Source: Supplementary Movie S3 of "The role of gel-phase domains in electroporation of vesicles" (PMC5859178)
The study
The authors apply electric pulses of increasing strength to giant unilamellar vesicles (GUVs; cell-sized artificial lipid vesicles, no living cells) made of fluid-phase lipid (DPhPC), gel-phase lipid (DPPC) or mixtures of both, and compare how the vesicles respond.

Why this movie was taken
It is part of the description of pure gel-phase (DPPC) vesicles. The vesicle receives a single 500 µs pulse of 744 V/mm, the fourth pulse of a series with about 5 min between pulses, so it has already been pulsed. Single-panel bright field; no fluorescence is shown. The vesicle was made with sucrose inside and glucose outside, and this refractive index mismatch gives the contrast between inside and outside. The movie opens with a title card. No clock is printed; playback is sped up 3.8 times and the observation period is 262 s. Recording was at about 10 to 25 frames per second. Scale bar 20 µm. The paper does not identify the large dark object at the right or state the field direction for this movie.

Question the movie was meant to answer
How do the shape, size and contrast of a gel-phase vesicle behave around a strong pulse and in the minutes after it?

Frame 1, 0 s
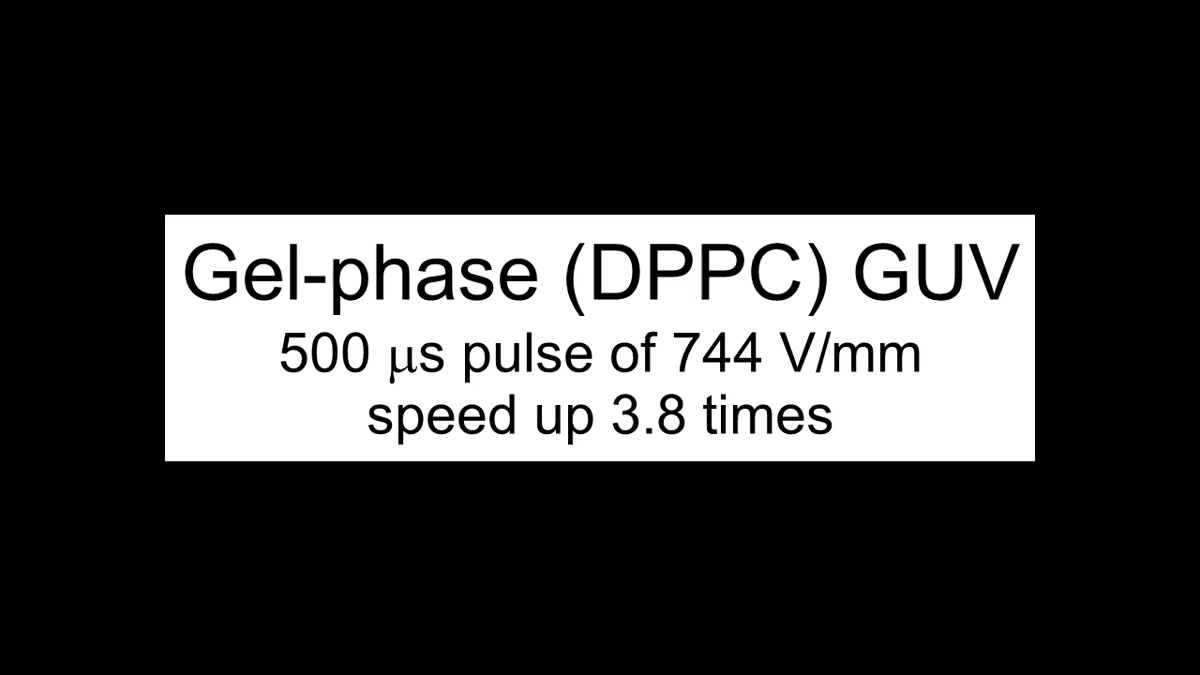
The system is a giant vesicle, a single closed shell of DPPC with sucrose inside and glucose outside, and no cell machinery to repair it. DPPC melts near 41 °C, so at room temperature its saturated chains are packed into a gel. From other work, such a membrane is stiff to bend, highly viscous, and thicker than a fluid bilayer, and it lacks the fluid bilayer's thermal undulations. An intact bilayer lets water through but holds back sugars, so the refractive index mismatch across it reports whether the barrier is keeping sucrose in and glucose out.

During the pulse, ions charge the membrane most strongly at the poles facing the electrodes. For a vesicle of 10 µm radius, 744 V/mm could nominally induce about 11 V if charging were complete, well above the roughly 1 V that typically porates fluid bilayers. Fluid membranes usually reseal quickly because line tension closes the pore as lipids flow. Gel lipids can barely flow, so defects may persist, leaking sugars and fading the contrast, while the shell may wrinkle or crack rather than stretch smoothly.

This frame is only the title card, so the vesicle's state is not yet visible. Three earlier pulses may already have left it with defects.

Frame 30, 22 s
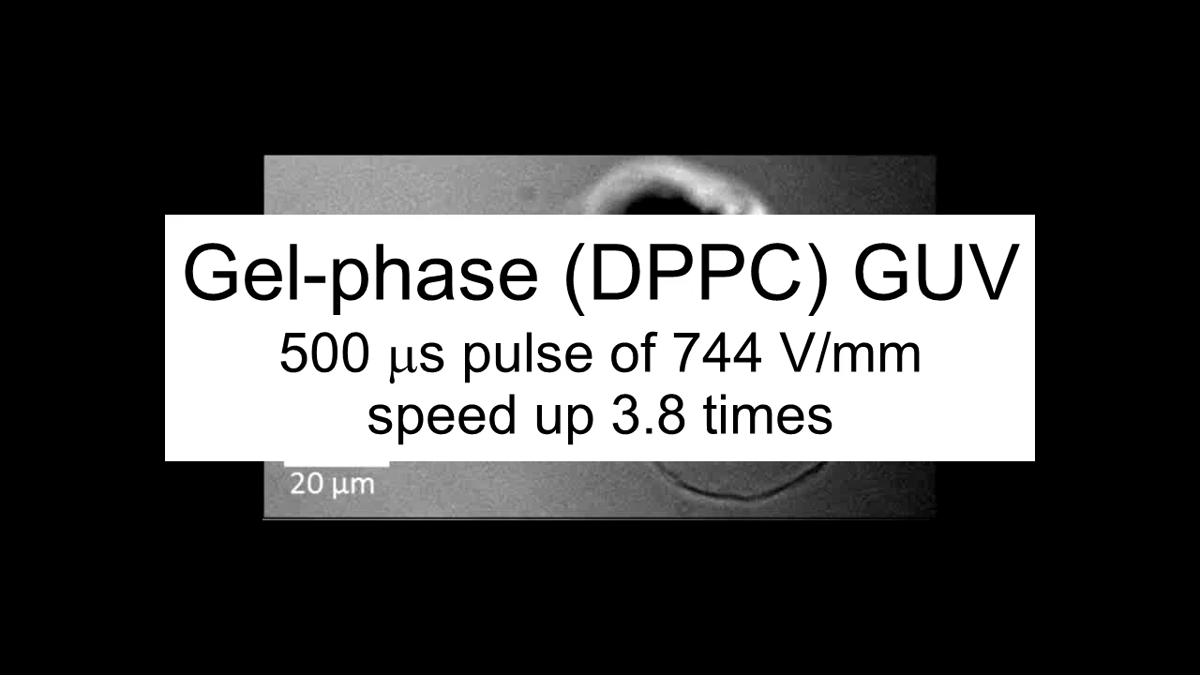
The pulse response still can't be judged, because the title card covers most of the chamber and whatever vesicle lies behind it. Below the card, a thin, dark, gently curved edge has come into view. It is probably a lipid membrane seen in profile: a bilayer separating sucrose from glucose bends light at its rim and gives this kind of outline. The arc is continuous but slightly uneven, which would suit a stiff gel shell that cannot smooth itself by flowing, though so short a stretch doesn't establish that.

Above the card is part of a much denser object with a dark core and a thick bright halo. It could be a lipid aggregate or a multilayered or collapsed vesicle, but this is a guess, and its link to the arc is hidden. With no complete outline or interior visible, neither earlier pulse damage nor sugar leakage can be read yet, and the 10 µm radius used before remains only illustrative.

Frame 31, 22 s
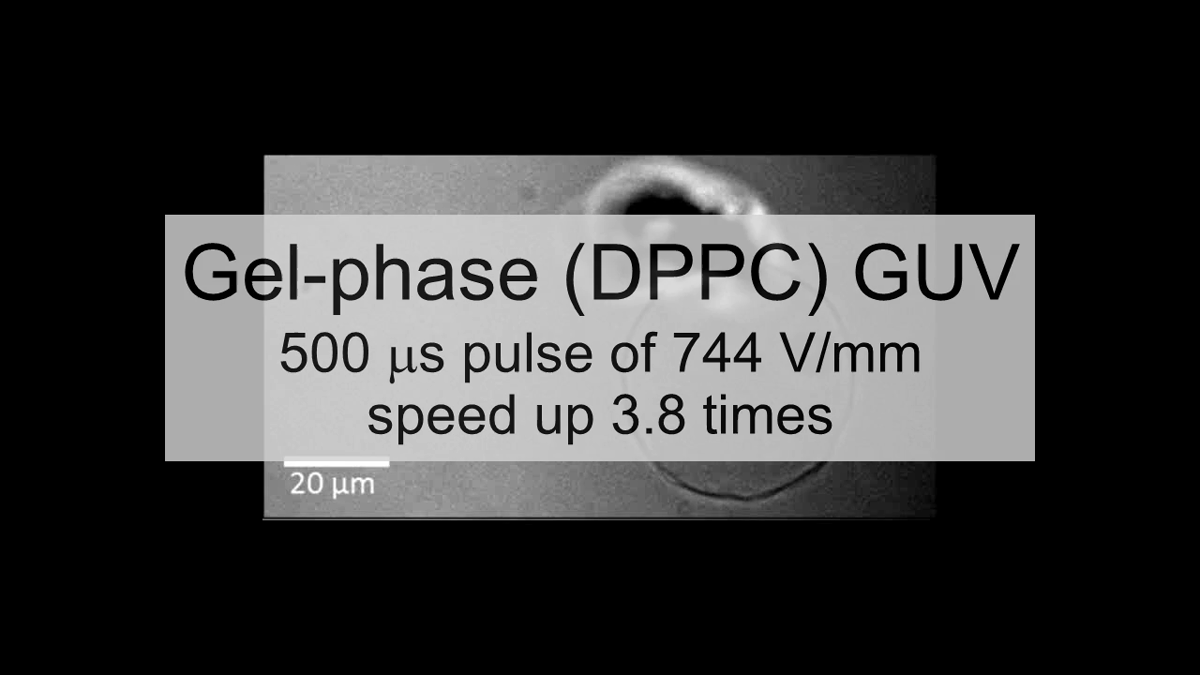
The arc noted earlier belongs to a nearly round vesicle, and nothing in this interval shows it responding to the pulse: only the title card is fading. Its faint outline, now showing through the card, joins the dark lower edge into a shell about 44 µm across by the scale bar, so the illustrative 10 µm radius was too small by about half. Because induced voltage scales with radius, full charging at the poles would nominally approach 25 V. The real membrane would probably break down long before reaching that.

The shell is still large and rounded after three earlier pulses, so they did not collapse it, although small persistent pores would be invisible here. The dense object lies against the vesicle's upper side and may be attached lipid, but overlap in projection is also possible. The half-transparent card washes out the interior, so sugar retention still can't be judged.

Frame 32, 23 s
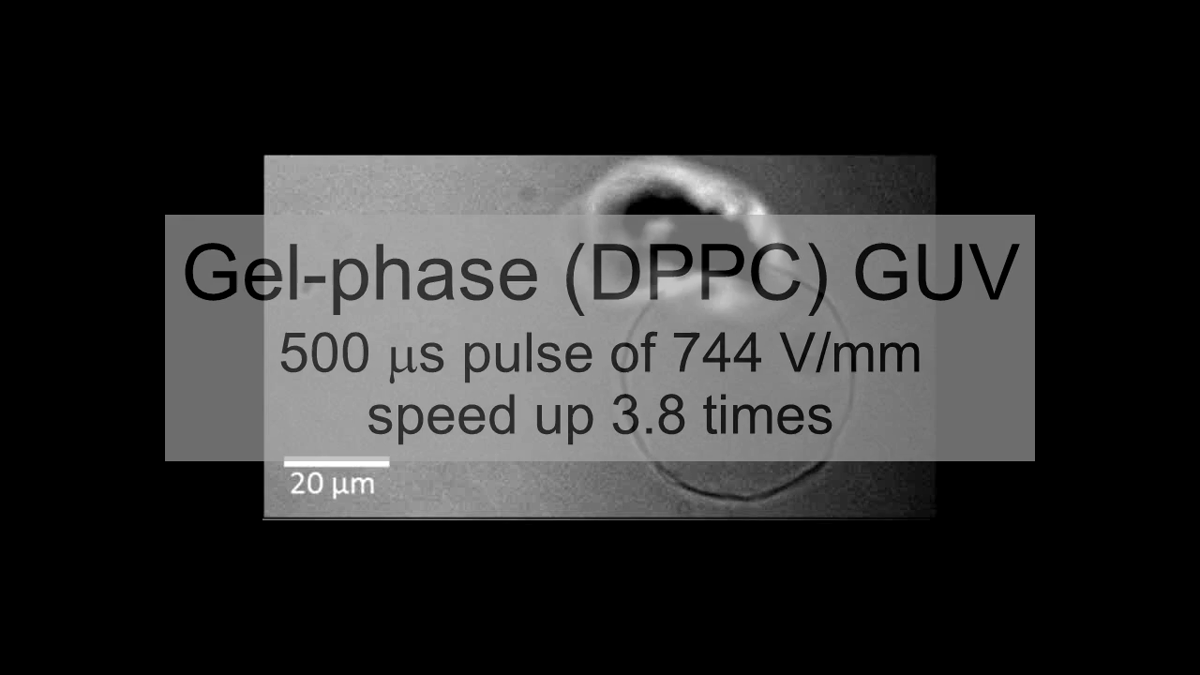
The vesicle shows no pulse response in this interval. Its rim keeps the same position and size, and it looks sharper only because the title card is fading.

The clearer view does add something about the shell's mechanics. The flank away from the dense object is not a smooth arc, but runs in nearly straight stretches joined by blunt bends, which strengthens the earlier hint of unevenness. A fluid bilayer under tension would round itself off as its lipids flow. Packed DPPC chains resist both shear and bending, so a gel shell can hold flat facets and corners. These probably formed as the vesicle cooled through its melting transition and lost membrane area, though the earlier pulses could have added some of them.

No gap is visible in the exposed rim, but submicroscopic pores would not show. The interior looks about as bright as its surroundings, but the remaining card still prevents a fair reading of sugar retention.

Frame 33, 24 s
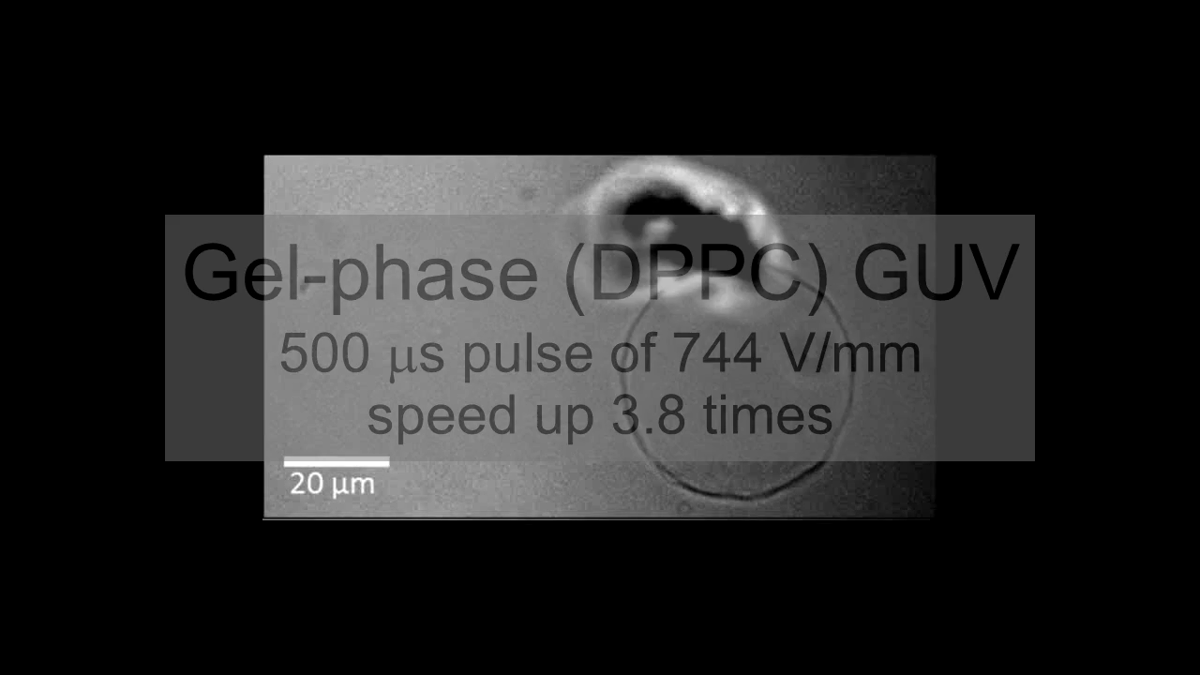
The vesicle is still quiet: its outline keeps the same size, facets and place beside the dense object, and only the fading card changes. No response to the pulse can be identified yet. The side facing away from the scale bar now reads as one continuous rim up to the dense object's halo, so no micrometre-sized opening shows there. The stretch behind that object stays hidden.

I said earlier that the card prevented any reading of sugar retention, but the vesicle's lowest part lies outside it and can be compared directly: the interior there nearly matches the surrounding glucose. This could mean that sugars had already partly mixed through defects from the earlier pulses, which gel lipids would be slow to close. It could equally reflect bright-field optics, which show a refractive index step mainly at the rim. Only a later change in the rim or interior contrast would help separate the two.

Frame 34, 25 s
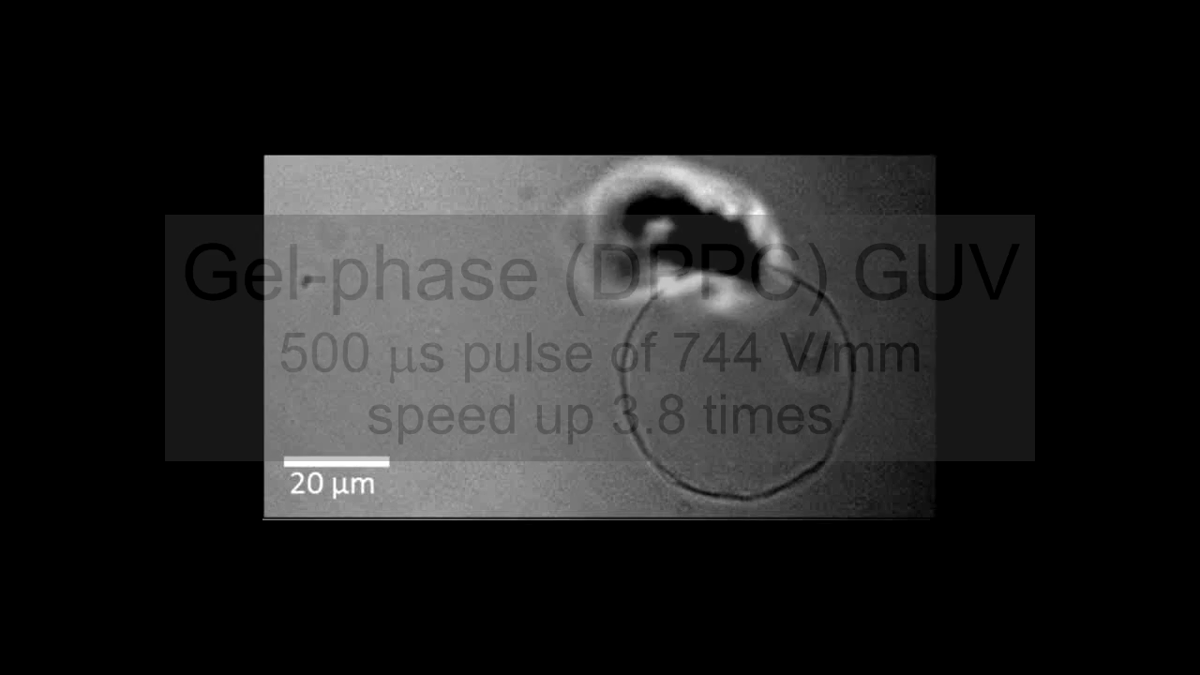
The vesicle holds still again: its rim keeps the same diameter and the same blunt bends, so neither a pulse response nor slow shrinkage can be identified. The fading card accounts for the darker, sharper look of the membrane.

The flank nearer the scale bar can now be followed beneath the thinning lettering and reads as one smooth curve, with no crease or scar from an earlier pulse that can be told apart from the letters crossing it. The blunt bends are therefore confined to the opposite, lower flank. A tense fluid bilayer would pull such bends round; their persistence fits a solid-like DPPC shell that stores deformation.

A faint, blurred patch also lies within the vesicle's outline near the opposite flank. It may be an out-of-focus fold or a bit of lipid above or below the focal plane, though leftover lettering overlaps it. The interior still nearly matches the surroundings, leaving sugar retention unresolved.

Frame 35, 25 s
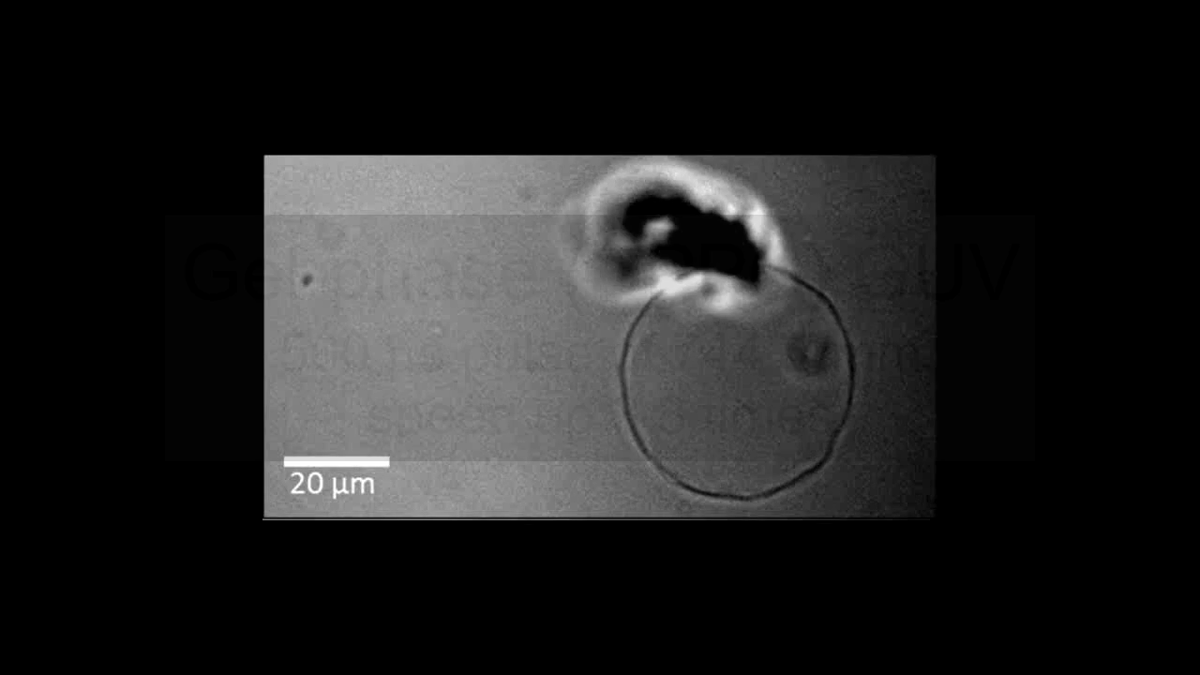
The vesicle still shows no response to the pulse: its rim keeps the same diameter and its place against the dense object as the last of the title card clears. The flank nearer the scale bar runs smoothly, while the blunt bends on the opposite lower flank remain, and these still fit a gel shell that holds its deformations.

The blurred patch inside the outline is real. It is a roundish body about 8 µm across with a darker, ring-like edge, probably a small vesicle or lipid clump out of focus. It could be enclosed or lie above or below the shell, and overlap in projection cannot tell these apart.

With the card nearly gone, the interior still differs little from the outside along the uneven illumination. This gives a baseline for later sugar loss, but does not show whether earlier pulses already caused leakage.

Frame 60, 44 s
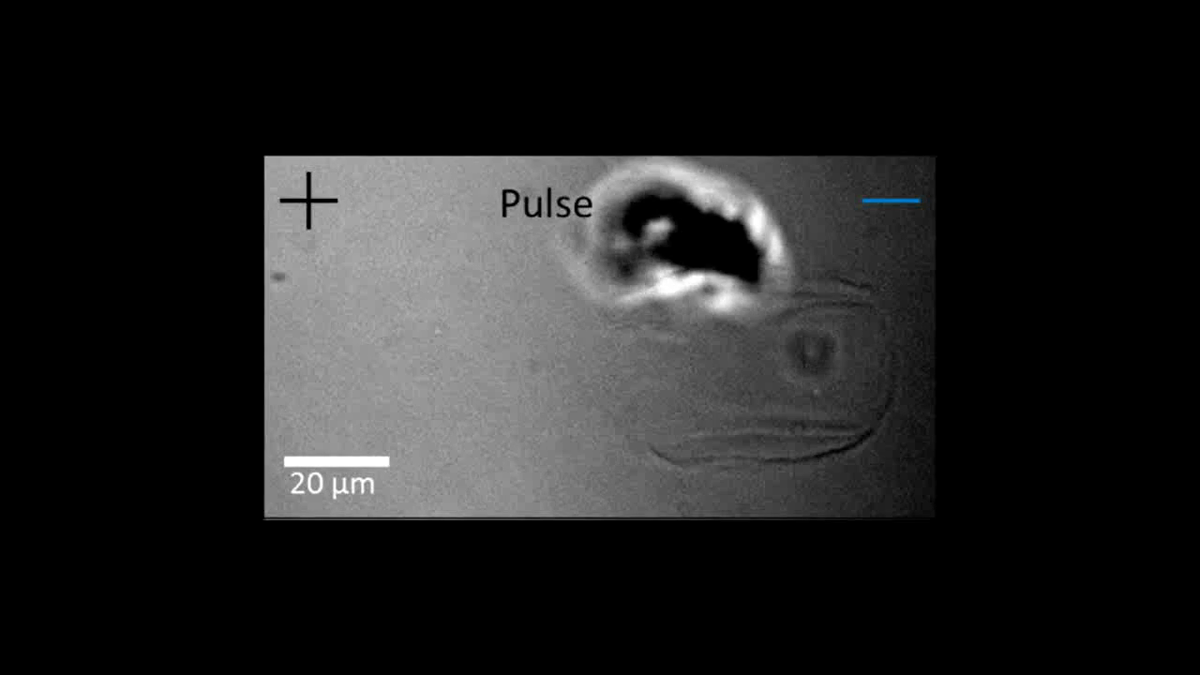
The vesicle has now met its pulse, and the field has pulled and folded its shell. It was still round at about 43 s, one frame earlier; by the frame marked as the pulse it is about 52 µm long along the electrode axis and about 36 µm across, having been 44 µm round. It reaches some 8 µm further toward the cathode, while the side flanks draw in and several lines run along the field beside both of them. Electrical stress probably stretches the shell between its poles and squeezes it around the equator; gel DPPC cannot flow to relax this, so it buckles into wrinkles. Wrinkles parallel to the field are known from other gel vesicles, though some doubled lines here could be motion during the exposure.

The anode-facing rim has nearly vanished. That may be a rupture, or membrane blurred or tilted out of focus. Its loss and the fainter rim elsewhere are compatible with sugar leakage but do not prove it.

The fluid moves too, and in opposite senses: a speck out in the chamber jumps about 4 µm toward the anode, while a small speck seen within the vesicle's outline jumps about 15 µm toward the cathode, further than the cathode-facing end itself. If that speck is enclosed, the vesicle's contents were driven strongly toward the cathode. The dense object and the small round body do not move, so the round body is probably not held in the shell.

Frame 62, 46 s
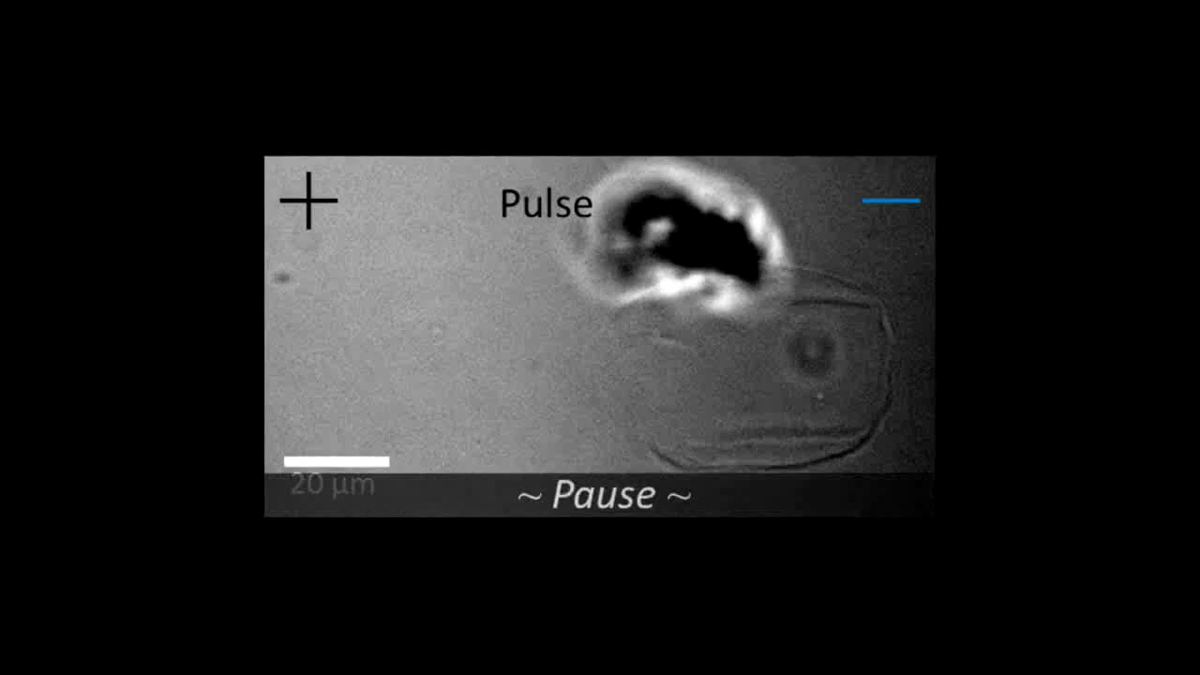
The shell has settled out of its blurred pulse state into a sharply creased, box-like form, and it has not sprung back to a sphere. The cathode-facing end, rounded a moment ago, is now flattened between blunt corners, while its reach toward the cathode is unchanged. The pulse lasts only 500 µs, less than one recorded frame, so a shape still present in a later frame probably outlasts the field. That fits gel DPPC yielding and folding irreversibly, because packed chains flow too slowly to round it off.

The doubled lines on the flank beside the dense object have resolved into one faint arc and one sharp crease, so that doubling was probably motion during exposure. The folds along the opposite flank persist and are more likely real wrinkles. The anode-facing rim is still missing, leaving rupture and defocus both possible.

The movie then pauses on this image, so the later stillness says nothing about stability or sugar loss.

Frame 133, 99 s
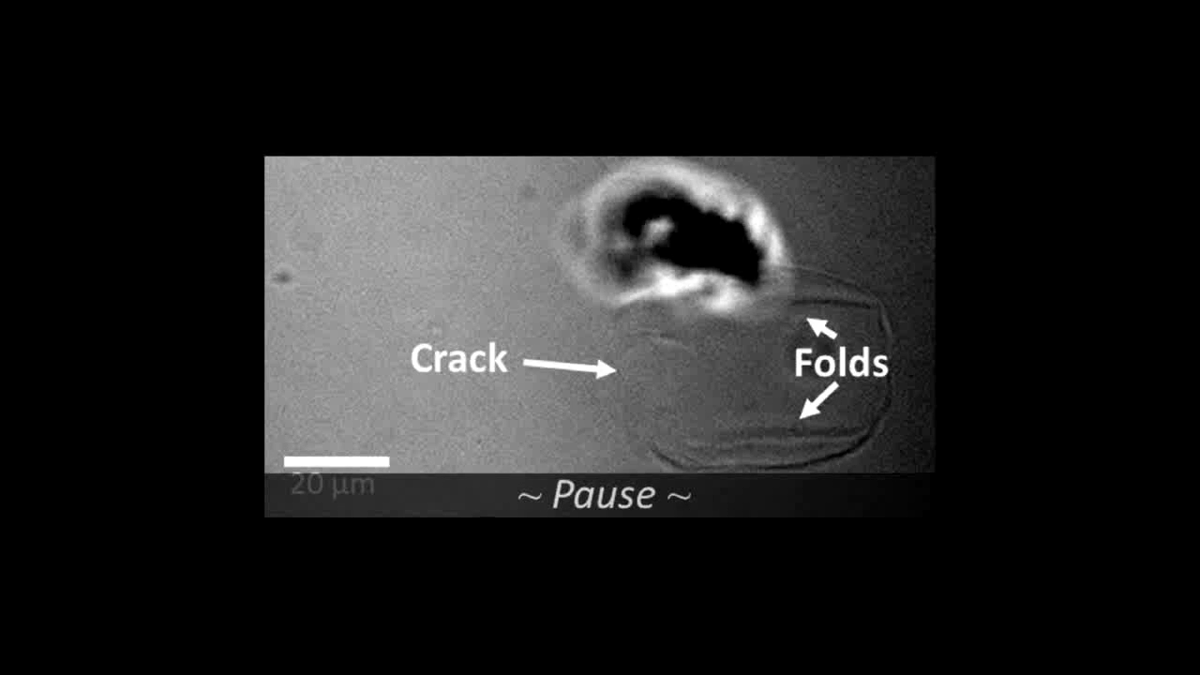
The shell itself does nothing new here: this is the same held image, so the 53 s on the label are not recovery time and the persistent creases say nothing about how long the damage lasts. What is new is the authors' own reading. They mark the anode-facing stretch where the rim had vanished as a crack, which favours rupture over the defocus I had left open, though the image adds no evidence of its own and the crack's edges remain too faint to measure.

They also mark the lines along both flanks as folds, supporting real wrinkles over motion blur. Together these suggest a solid-like response: packed DPPC probably fractured near one pole and buckled along its flanks instead of flowing. With no resting potential in a vesicle, the choice of pole may reflect an older flaw, perhaps from an earlier pulse. A crack would give sugars a route across, but leakage and resealing can be judged only once real time resumes.

